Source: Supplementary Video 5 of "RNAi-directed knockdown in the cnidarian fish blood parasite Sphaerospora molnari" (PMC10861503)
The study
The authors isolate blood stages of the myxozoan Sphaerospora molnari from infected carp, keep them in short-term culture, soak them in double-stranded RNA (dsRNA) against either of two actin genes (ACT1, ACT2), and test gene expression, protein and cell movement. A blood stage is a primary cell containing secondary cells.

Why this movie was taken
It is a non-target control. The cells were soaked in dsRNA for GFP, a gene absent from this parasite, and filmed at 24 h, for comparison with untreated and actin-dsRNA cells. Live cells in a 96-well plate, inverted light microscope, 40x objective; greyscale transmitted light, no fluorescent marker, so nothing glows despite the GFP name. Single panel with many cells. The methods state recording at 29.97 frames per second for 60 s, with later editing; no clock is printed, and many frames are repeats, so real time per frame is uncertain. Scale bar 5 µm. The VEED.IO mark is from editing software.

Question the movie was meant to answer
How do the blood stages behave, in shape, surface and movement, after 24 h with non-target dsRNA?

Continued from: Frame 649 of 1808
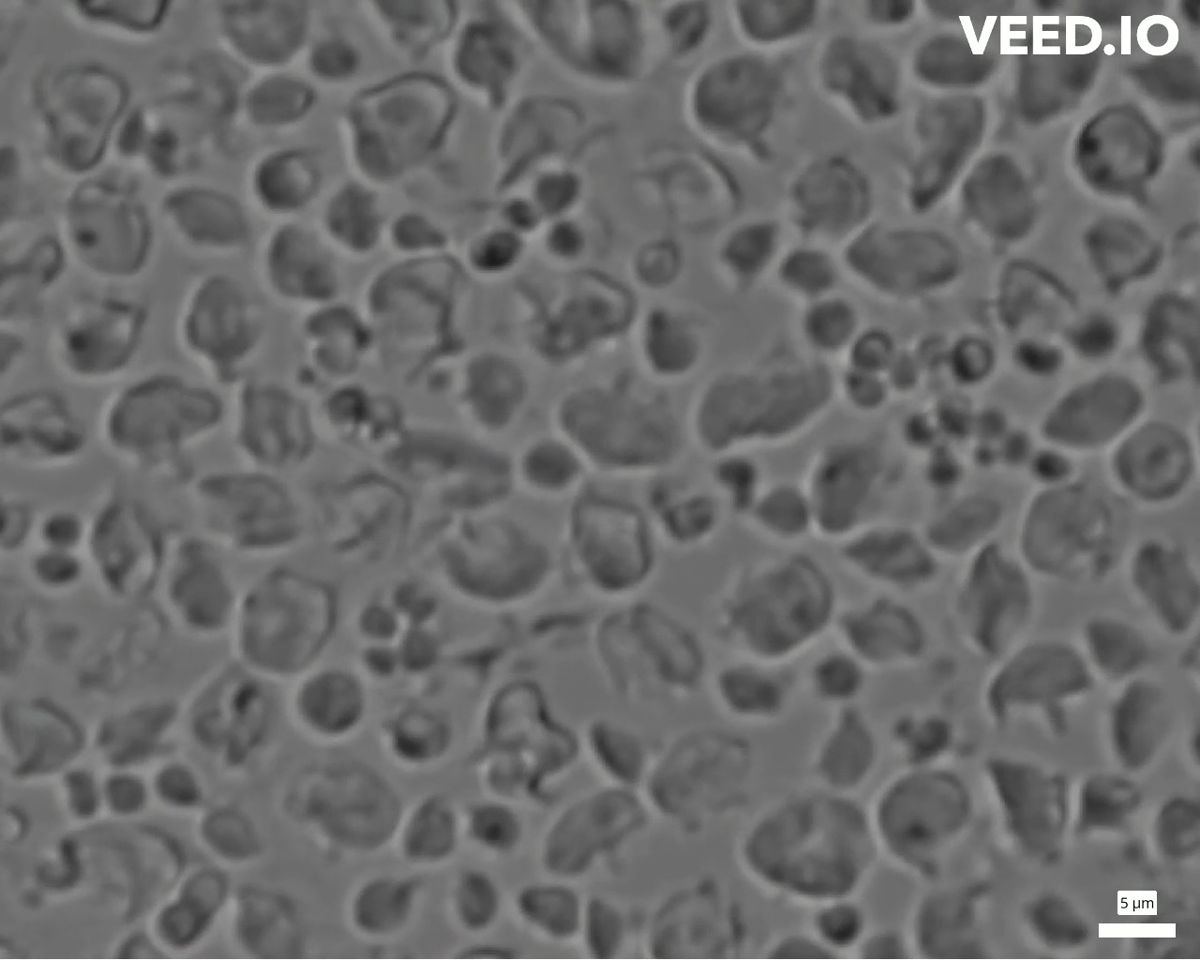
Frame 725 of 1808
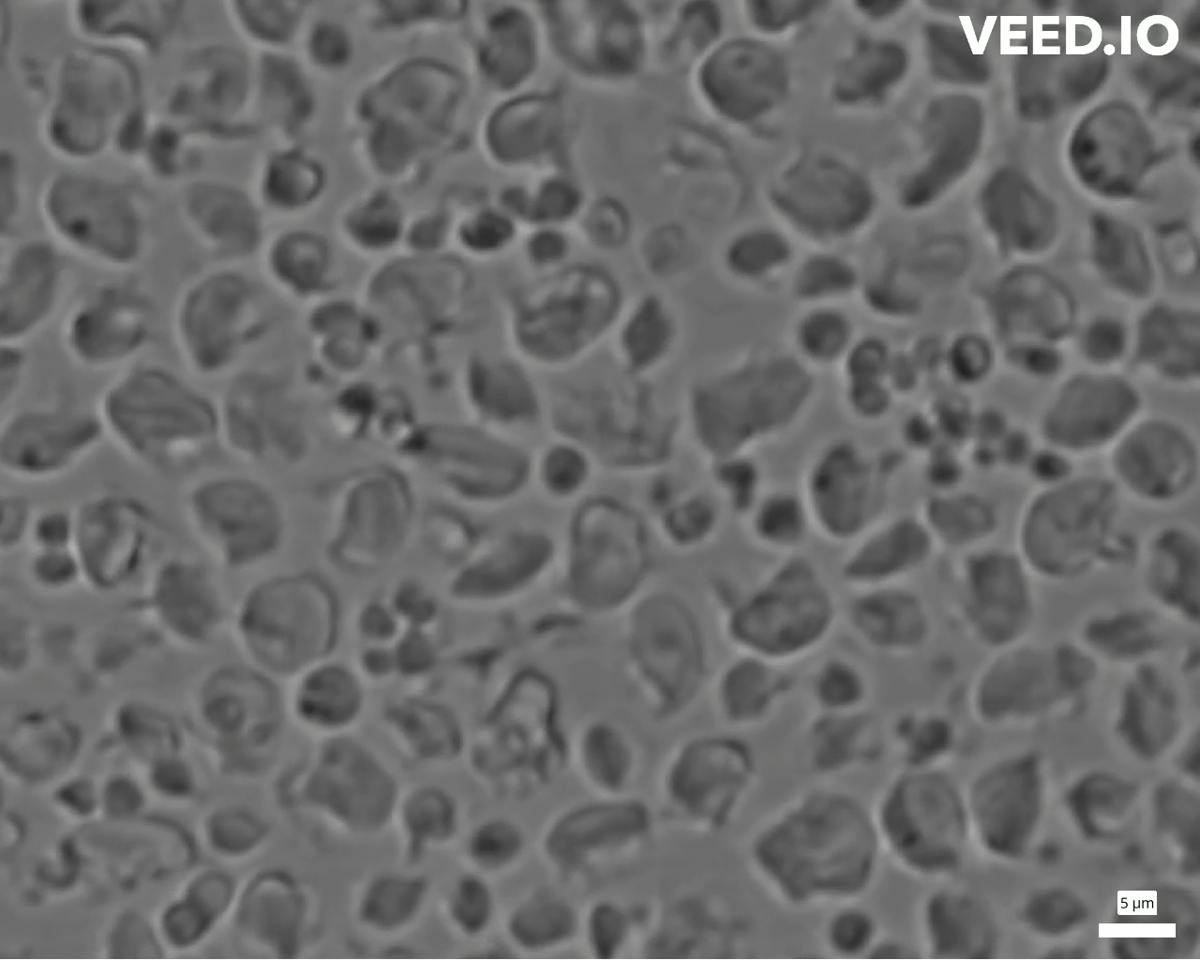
Active projection sites move around the cortex of a single cell. Above and to the right of the tiny-body cluster, an oval primary cell first extends a point on its lower side, then raises short spikes along its upper edge, becomes ragged on the right and finally smooths into a tilted oval. Actin assembly probably starts at one patch and shuts down as another takes over, although rolling could carry a patch around.

Other cells hold their polarity longer. The club-shaped cell keeps its tapered end for nearly the whole interval, then bends into a smooth crescent. The cell with marginal granules stays round, its granules on one side and a small ragged projection on the other, so local protrusion need not deform the whole cell.

Just above the cluster, the former spindle folds lengthwise, then turns pale and indistinct within the last part of the interval. It has probably flattened or tilted out of focus, another reason not to read paleness as death.

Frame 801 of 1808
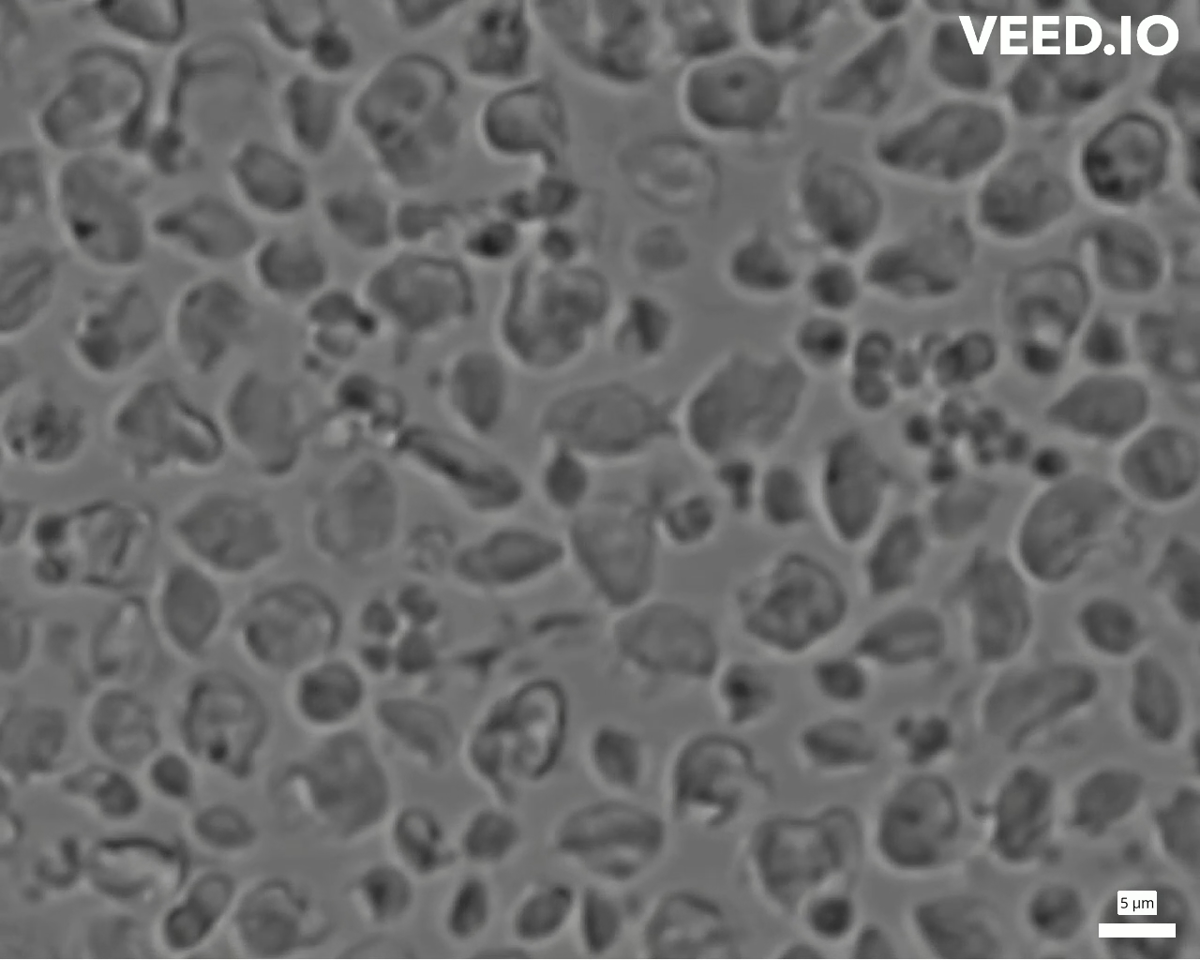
Polarity in some primary cells now lasts longer than the individual projections that mark it. Just below and to the right of the tiny-body cluster, a large cell keeps a smooth dome on its upper left while its opposite side frays, indents into a notch and frays again. Only near the end does that side fill out, leaving a nearly smooth oval. Left of it, another cell keeps its ragged fringe on the side facing the cluster for most of the interval, then becomes a slim, smoother oval. Actin is probably turning over repeatedly within one active patch of cortex while the rest stays under steadier tension. This complements the wandering sites seen earlier.

The pale former spindle above the cluster soon regains a clear oval outline, then develops a waist and finally a tapered, ragged form. A pale, ragged cell near the centre likewise becomes a sharp lemon shape with a short tail. Their recovery confirms that paleness here was temporary, from flattening, tilting or focus, and not death.

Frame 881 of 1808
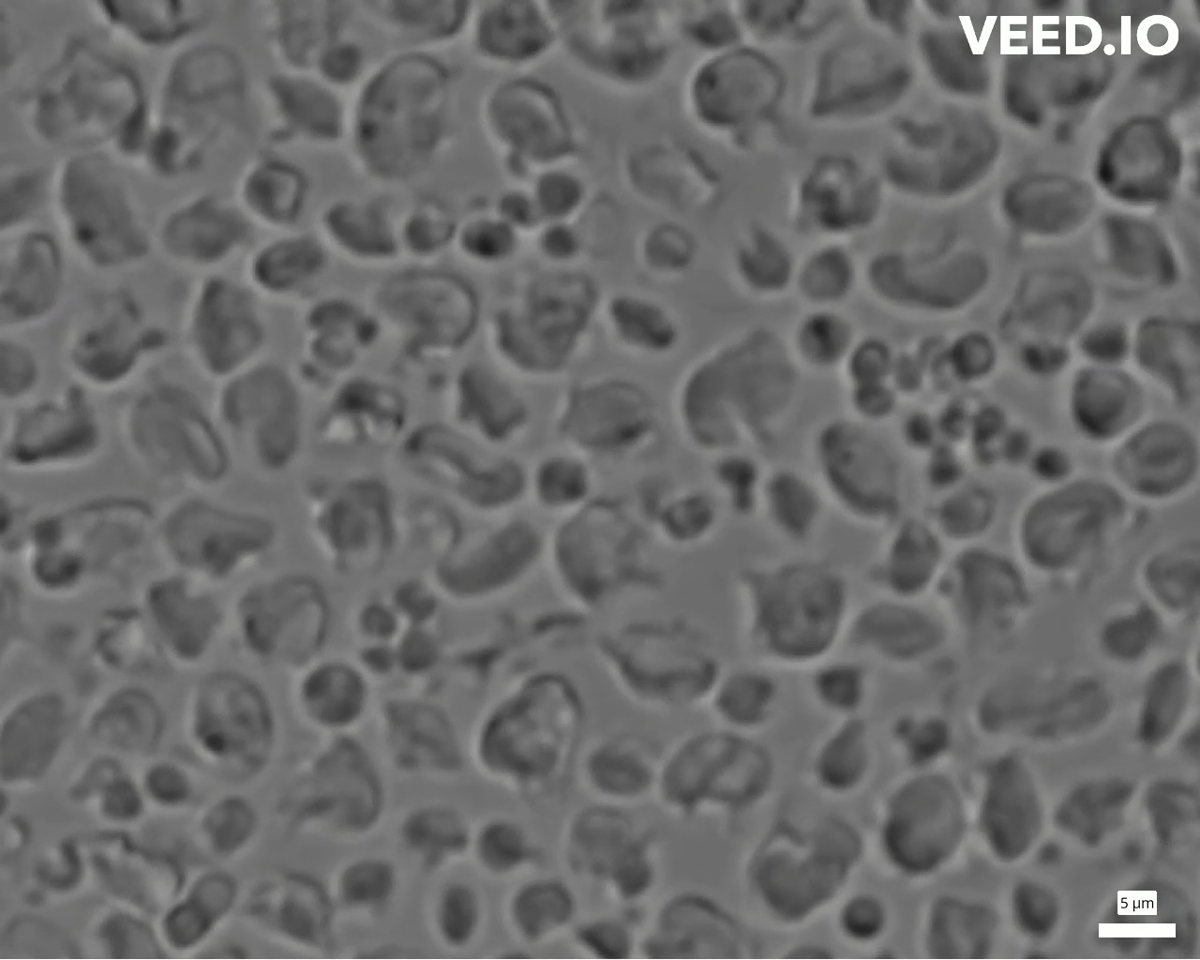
The blood stages can bend inward as well as push outward, so their folds come from concave cortex too. Just above the tiny-body cluster, the tapered, ragged cell smooths and broadens, then its upper side dents midway and widens into a hollow, leaving a smooth bean. The cortex is probably contracting on that side while cytoplasm shifts to both ends, though rolling could turn an existing hollow into profile. The elongated cell above it follows a similar path: it loses its left-hand point, then ends as a dome with a frayed, indented top.

Right of the cluster, a pointed cell shortens into a compact, darker, rounded form, mostly in the second half. No fragment separates, so it has probably tilted end-on or thickened rather than lost volume.

Nearby, the cell with marginal granules stays round but is not quiet: in the second half it throws out a curved, tail-like fold from its lower right edge, then draws it in by the end. A cell can therefore fold strongly at one place without changing its overall outline. The clustered bodies hardly move.

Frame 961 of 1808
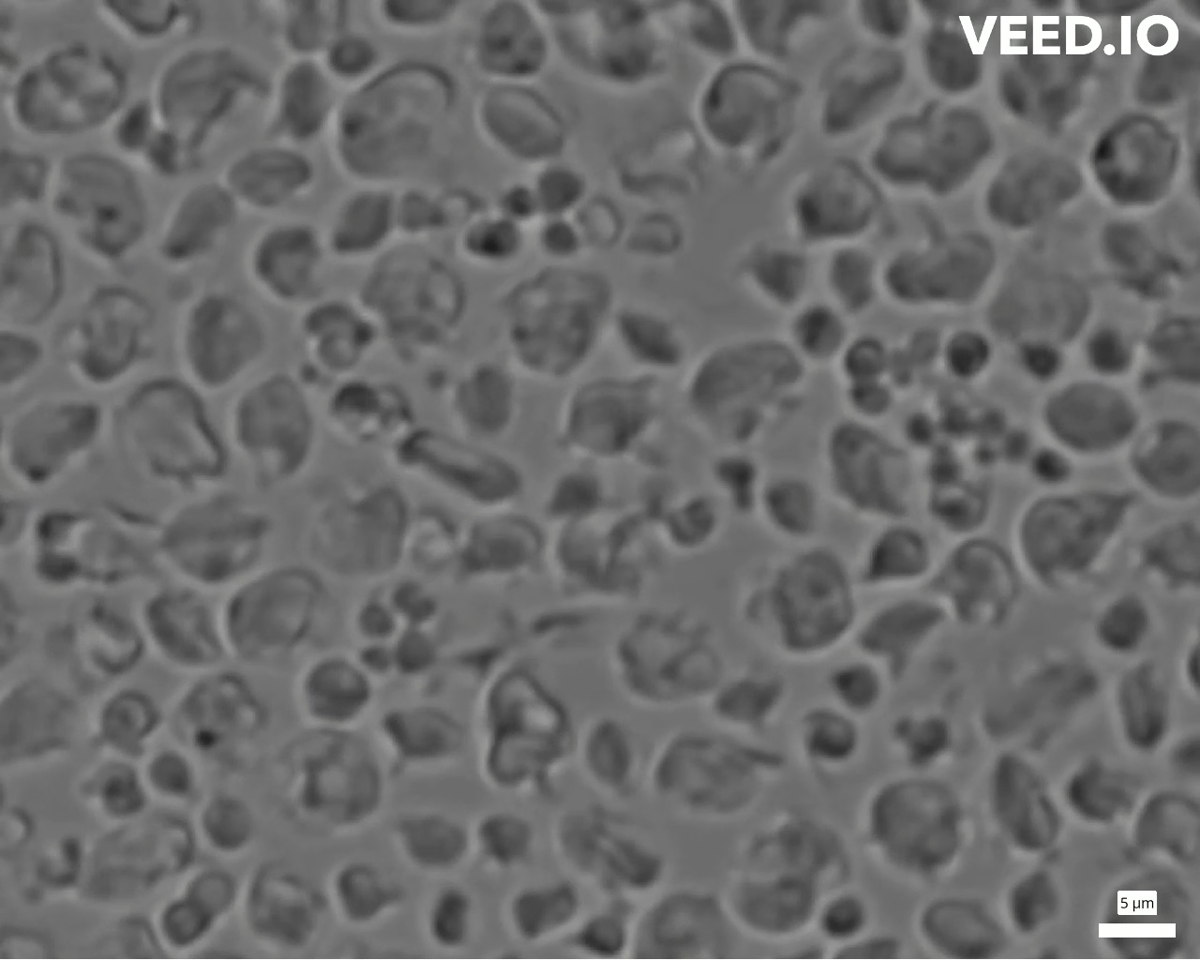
Compact primary cells can open out again without visibly gaining material. Right of the tiny-body cluster, the dark, rounded cell first lengthens into an upright spindle, then broadens, and late in the interval lies across its former axis as a smooth oval. This supports the earlier reading that it had tilted or thickened rather than lost volume. The last step is probably rolling or swinging, perhaps with cortical relaxation.

Above the cluster, the bean-shaped cell raises short spikes from its hollow early on, loses them, flattens and ends lobed, with a thin strand above. Concave cortex can therefore also protrude, so actin assembly is probably not confined to bulging regions.

Below and right of the cluster, the large cell first frays, then draws out a point around mid-interval and keeps it on the same side, while a second foot below appears only briefly. One polarised extension can thus outlast another on the same cell. Still, these cells remain near their neighbours, so remodelling again yields little travel.

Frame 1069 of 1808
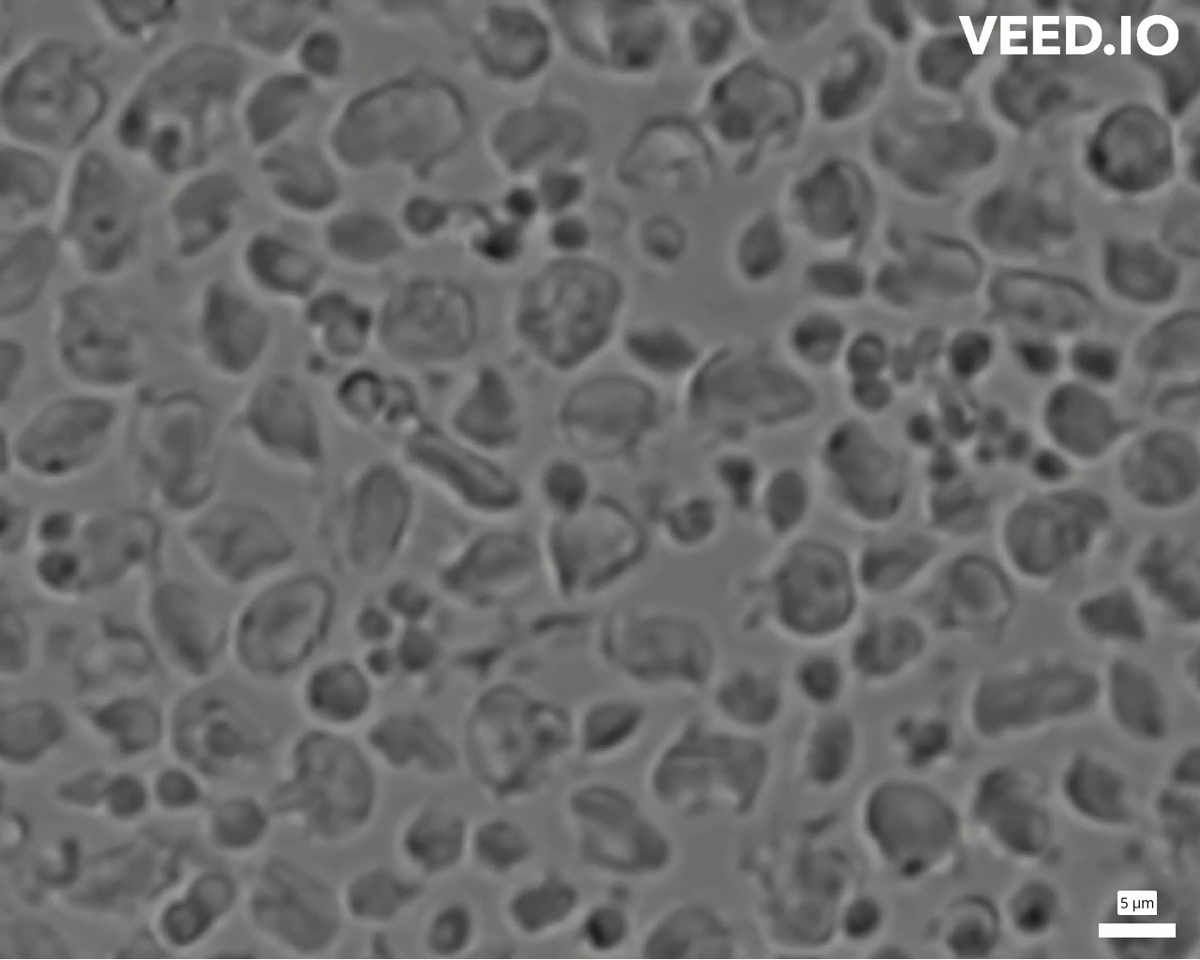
The primary cells reshape their cortex around contents that hold their arrangement better than the outline does. Below the tiny-body cluster, a cell goes from a footed dome to a pointed, angular form and back to a ragged dome, while a rounded outline persists inside. This is probably a secondary cell carried along as the surrounding cytoplasm deforms. Left of the cluster, a cell tapers, shortens and broadens with a dark spot staying at its upper-left end, which suggests bending and contraction more than tumbling, provided the spot belongs to it and is not an attached body.

Lasting polarity also ends. The large cell below and right of the cluster keeps its point until mid-interval, then blunts and frays there, while the smooth oval above it rounds up, turns angular and ends with a short tail. Above the cluster, a broad, pale cell gradually narrows into a crisp-edged bean, probably by folding or tilting. Near the upper centre, a faint, folded cell likewise regains a clear dome late on, more evidence that faint cells can be active.

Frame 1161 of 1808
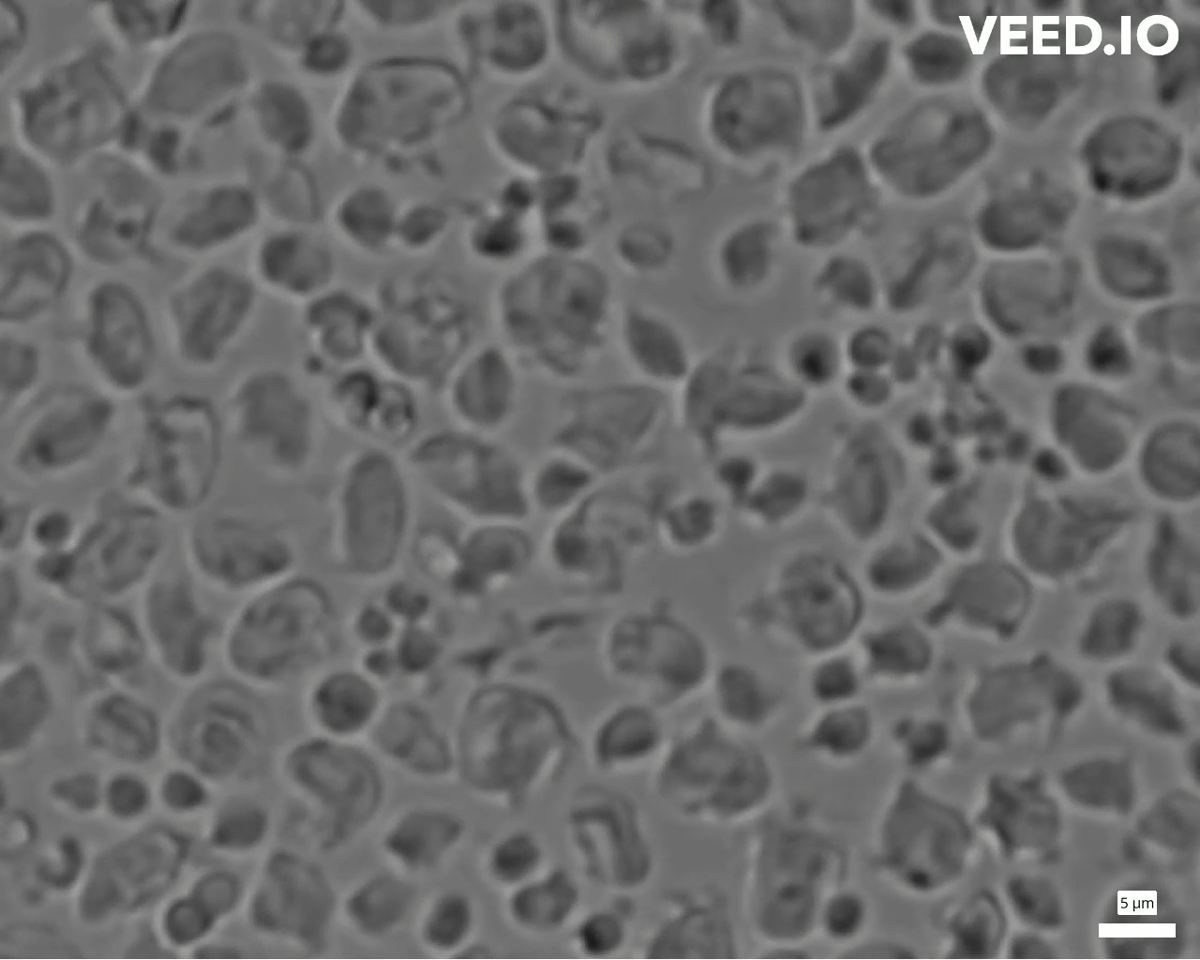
Several primary cells switch between slim and broad profiles without much change in length, so they are probably thin, flexible bodies that fold lengthwise or roll about their long axis. Left of centre, a slim rod stays narrow until mid-interval, then opens into an oval about twice as wide but still roughly 7 µm long. Above the tiny-body cluster, the bean likewise opens into a broad, squared form, while its left neighbour runs the opposite course: a smooth oval that late on gains a dark lengthwise ridge. Uneven cortical contraction could crease such a cell, and relaxation reopen it, without any change in volume.

Left of the cluster, a cell becomes an upright spindle and its dark end spot is lost from view by mid-interval, so that spot is a weaker marker for excluding rolling than I suggested. In the lower right, a smooth, rounded cell turns boxy, then ends pointed and spiky, probably through renewed actin assembly at several cortical sites.

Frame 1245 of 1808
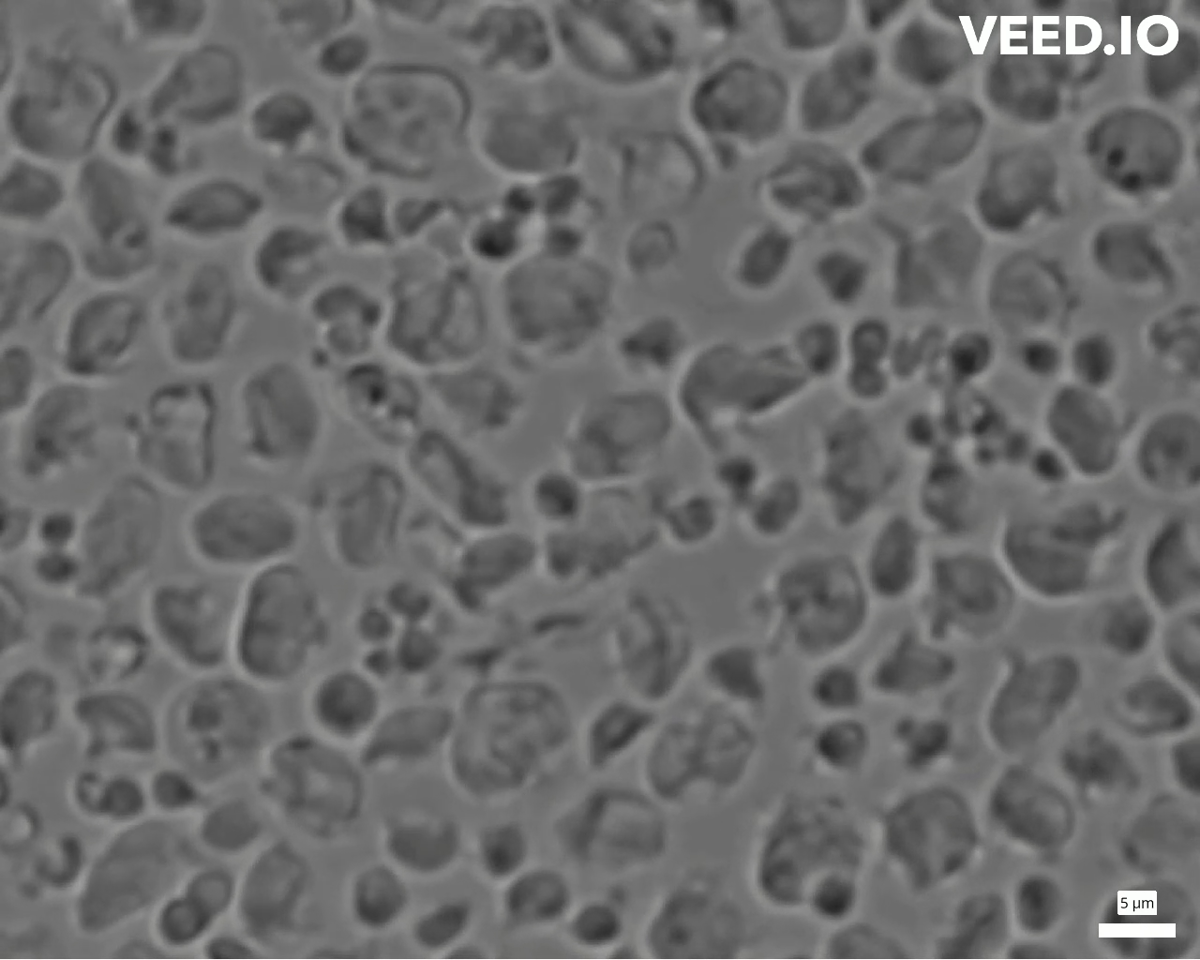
The blood stages are still cycling their cortex, and one cell's granules now reveal rolling. The cell long marked by granules at its rim keeps a nearly round outline, turning briefly polygonal, while late in the interval one dark granule leaves its left edge and begins to shift inward; another stays near the lower rim. The cell has probably turned that granule toward the viewer, although transport through the cytoplasm is possible; "marginal" was thus partly a matter of viewpoint.

In the lower right, two neighbouring spiky cells smooth out, one early and the other past mid-interval, and both end as rounded bodies, so their spikes were short-lived, as expected of folds that are quickly reabsorbed. Above the tiny-body cluster, a domed cell instead keeps a ragged fringe on its lower and right sides for much of the interval, then largely withdraws it.

Nearby, a broad oval contracts or tilts late into a compact disc with rounded internal contours, perhaps a secondary cell. Its creased left neighbour opens early and stays broad, so that dark ridge was probably a fold.

